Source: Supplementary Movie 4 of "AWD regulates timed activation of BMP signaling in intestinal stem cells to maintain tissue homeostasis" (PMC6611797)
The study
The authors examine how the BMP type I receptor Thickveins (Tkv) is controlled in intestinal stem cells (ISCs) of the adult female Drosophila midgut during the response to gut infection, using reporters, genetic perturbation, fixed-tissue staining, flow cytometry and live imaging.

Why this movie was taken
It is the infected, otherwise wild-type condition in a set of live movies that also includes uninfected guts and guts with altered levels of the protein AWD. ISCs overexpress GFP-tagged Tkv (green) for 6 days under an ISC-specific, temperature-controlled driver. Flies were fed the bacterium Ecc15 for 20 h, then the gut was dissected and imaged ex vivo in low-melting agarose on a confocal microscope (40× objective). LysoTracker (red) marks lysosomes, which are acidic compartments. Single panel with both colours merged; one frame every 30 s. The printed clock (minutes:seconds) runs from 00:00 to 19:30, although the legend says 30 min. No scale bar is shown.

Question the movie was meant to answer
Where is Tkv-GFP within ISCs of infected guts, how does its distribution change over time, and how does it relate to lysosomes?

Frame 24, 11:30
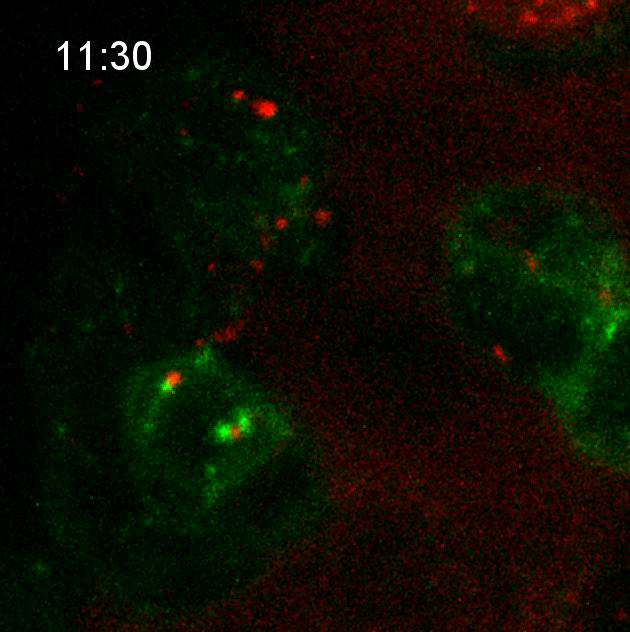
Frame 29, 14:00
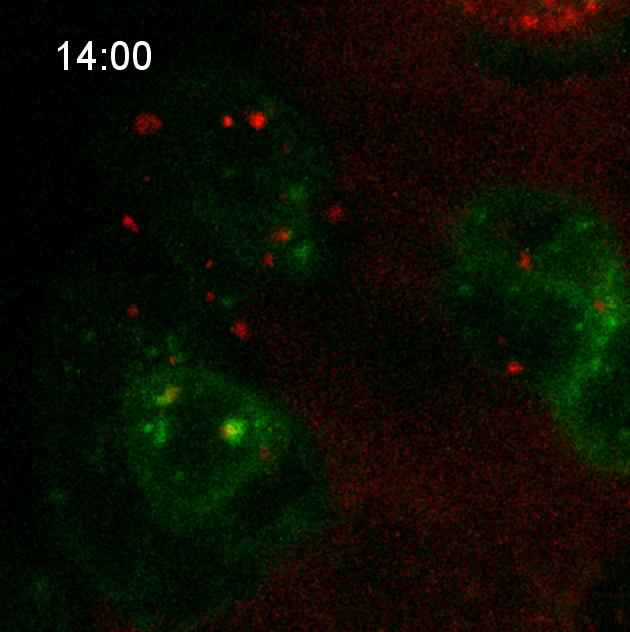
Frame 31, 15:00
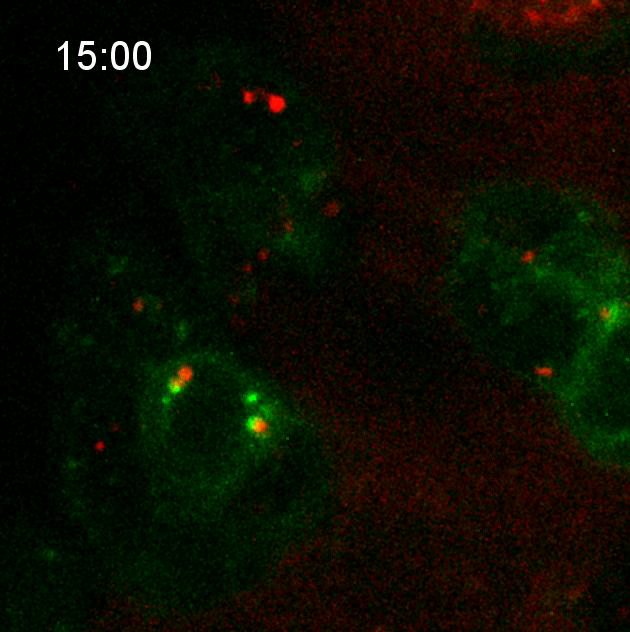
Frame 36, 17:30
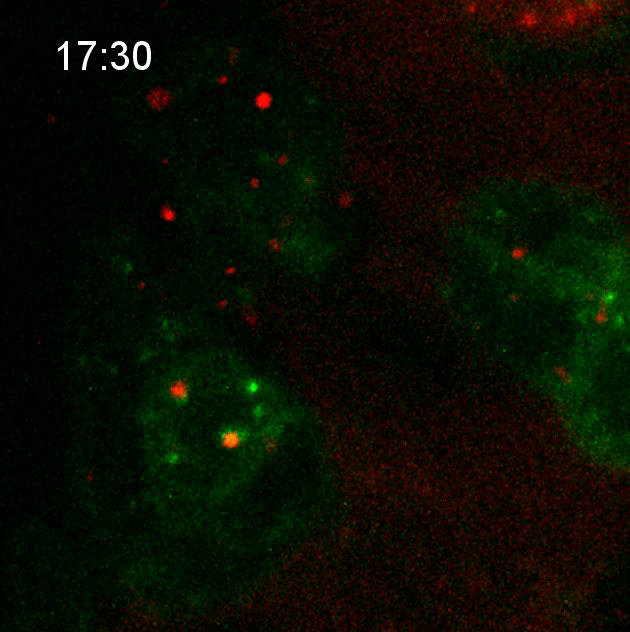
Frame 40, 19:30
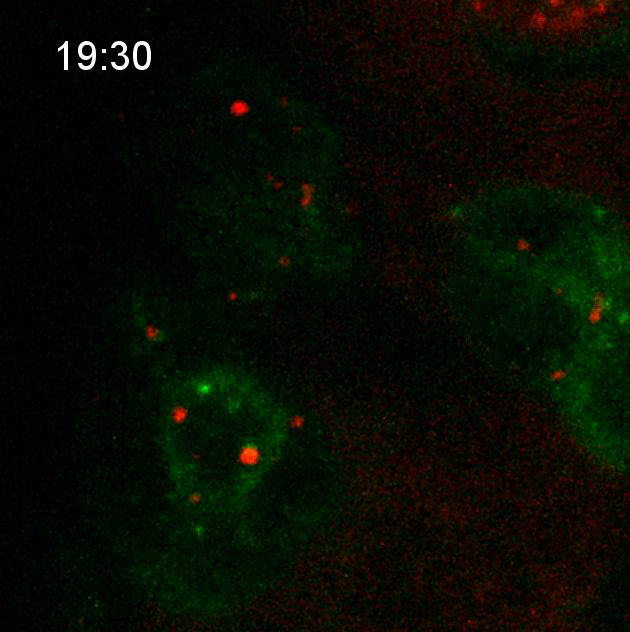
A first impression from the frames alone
Two separate Tkv–lysosome clusters in one ISC become LysoTracker-dominated within the same few minutes. Seen: for about 15 min both clusters alternate between overlap and side-by-side contact with acidic vesicles. From about 16:00–17:00 both become compact, rounded, mainly acidic bodies with only weak or edge Tkv-GFP, while a nearby LysoTracker-negative Tkv punctum stays bright. The clusters lie on opposite sides of the dark central region, so near-simultaneous change is not expected if each matures independently. Inference: a cell-wide change in acidification, fusion competence or signalling state could trigger it, giving pulsed receptor delivery. Known: acid dims GFP, so delivery and pump activation would look alike. A shared focus change could also produce the synchrony.

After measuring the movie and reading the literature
Two receptor clusters turn acidic, not clearly together
In one infected fly gut stem cell, two clumps of a growth-signal receptor both end the movie looking mostly acidic, but one drifted there gradually and was mostly acidic for minutes before the other switched abruptly, so a shared trigger is not shown.

The test that would settle this, volumetric imaging of many cells, cannot be run: there is one cell, two clusters and one optical plane.

Infected stem cells take Tkv into vesicles that meet lysosomes. In Movie 4 two Tkv-GFP clusters lie across the dark nuclear region of the lower-left cell. The first reader proposed that both became acid-dominated together after about 16:00, hinting at a cell-wide trigger.

The end state is real in both of the two clusters: compact, LysoTracker-bright bodies with little or edge green, while a green-only punctum nearby stays bright. Display compression does not erase green under bright red to a degree that would make this.

The joint switch is not supported. The left cluster was red-dominant in 14 of 16 frames from 06:30 to 14:00; the right in none. The right then switched abruptly at 14:30. The left changed gradually: a straight trend fits it better than a step, the reverse of the right. Its rise is already present before a refocus-like jump at 09:30. Frame-to-frame changes in the two clusters correlate weakly.

Several results go against a clean dismissal. Green relative to the cell's diffuse green steps down at frame 32 on the right and 33 on the left, and core measures in both step at frame 30. The left steps are weak and move with disc size, and two random steps fall within two frames 15% of the time. I first read dimming of a neighbouring cell as evidence for a shared optical change; once I tracked that cell the step disappeared, so I withdraw it. Within the stem cell itself, diffuse green drops at frame 31, the section shrinks and successive frames match less well, so its plane probably changed.

The two losses also look unlike one another. On the right a green-only part separates from the acidic body and that half keeps most punctate green; on the left it mostly goes. Independent fusion or acidification is my inference. Acid dims GFP, so delivery, quenching and degradation are untested.

No other movie is a second wild-type infected LysoTracker recording; sampled frames of the four others show no paired switch, but their clusters were not tracked.

The paper shows Tkv puncta in acidic compartments in fixed tissue and counts live puncta, but does not follow single clusters. The nearest opened work is live endolysosome formation in mammalian cells; Tkv breakdown in testis lysosomes is also known. What remains new is one in-vivo example; the cell-wide trigger is about 8% likely.

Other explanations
1. Plane/focus change alone: own-cell diffuse green steps at frame 31, section shrinks, frames match less well. Against: A's core red doubles, a green reference stays bright, cluster green falls more than diffuse green, and the tracked neighbour shows no clear step. About 20%; needs a z-stack.
2. Cell-wide trigger (first reader's idea): for, normalised green steps at 32 and 33 and core fraction at 30 and 30. Against: red dominance comes minutes earlier in B, B fits a gradual trend better, its step time depends on disc size, and A-B correlations are weak. Two uniform step times fall within 2 frames by chance 15% of the time and on the same frame 3%; several measures were tried, so this is not a significant result. About 8%.
3. Acid quenching without new delivery: GFP is known to dim in acid; not separable from degradation here; fits B better than A, where green visibly separates.
4. Bleaching, dye redistribution, clipping: enterocyte red background falls 39 to 15 while tracked bodies brighten; late red clips near 250. About 7% as sole cause.

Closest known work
Nearest, PMC5026700 (opened): live NRK cells, late endosomes and lysosomes kiss or fuse to make acidic endolysosomes; same contact-then-acidic sequence; differs in cell, cargo and no paired timing. PMC6611797 (source, opened): same receptor and cells, overlap with lysosomes, no conversion kinetics. PMC7769618 (opened): Tkv degraded in LysoTracker-positive lysosomes of testis hub cells; different cell, no paired timing. PMC8635980 and PMC4428688 (abstracts only): endosome maturation assay; fusion separable from V-ATPase acidification in fly fat body. Left as new: only a single-cell example of Tkv-GFP clusters becoming acid-dominated over minutes in an infected ISC. No search hit described coordinated conversion.

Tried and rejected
Needed tests that cannot be run: z-stack, many cells, acid-resistant second tag, V-ATPase or HOPS block. Run and failed: tracked-neighbour dimming (r2 0.10), so I withdrew the claim that a neighbour dims in step. Rejected: codec loss as the main cause of missing green; repeated frames; refocus at 19-20 as the cause of B's rise (present in frames 1-19); a joint red switch; focus as the whole story (not fully excluded). Cross-movie mask fractions are coarse and no longer used as evidence.

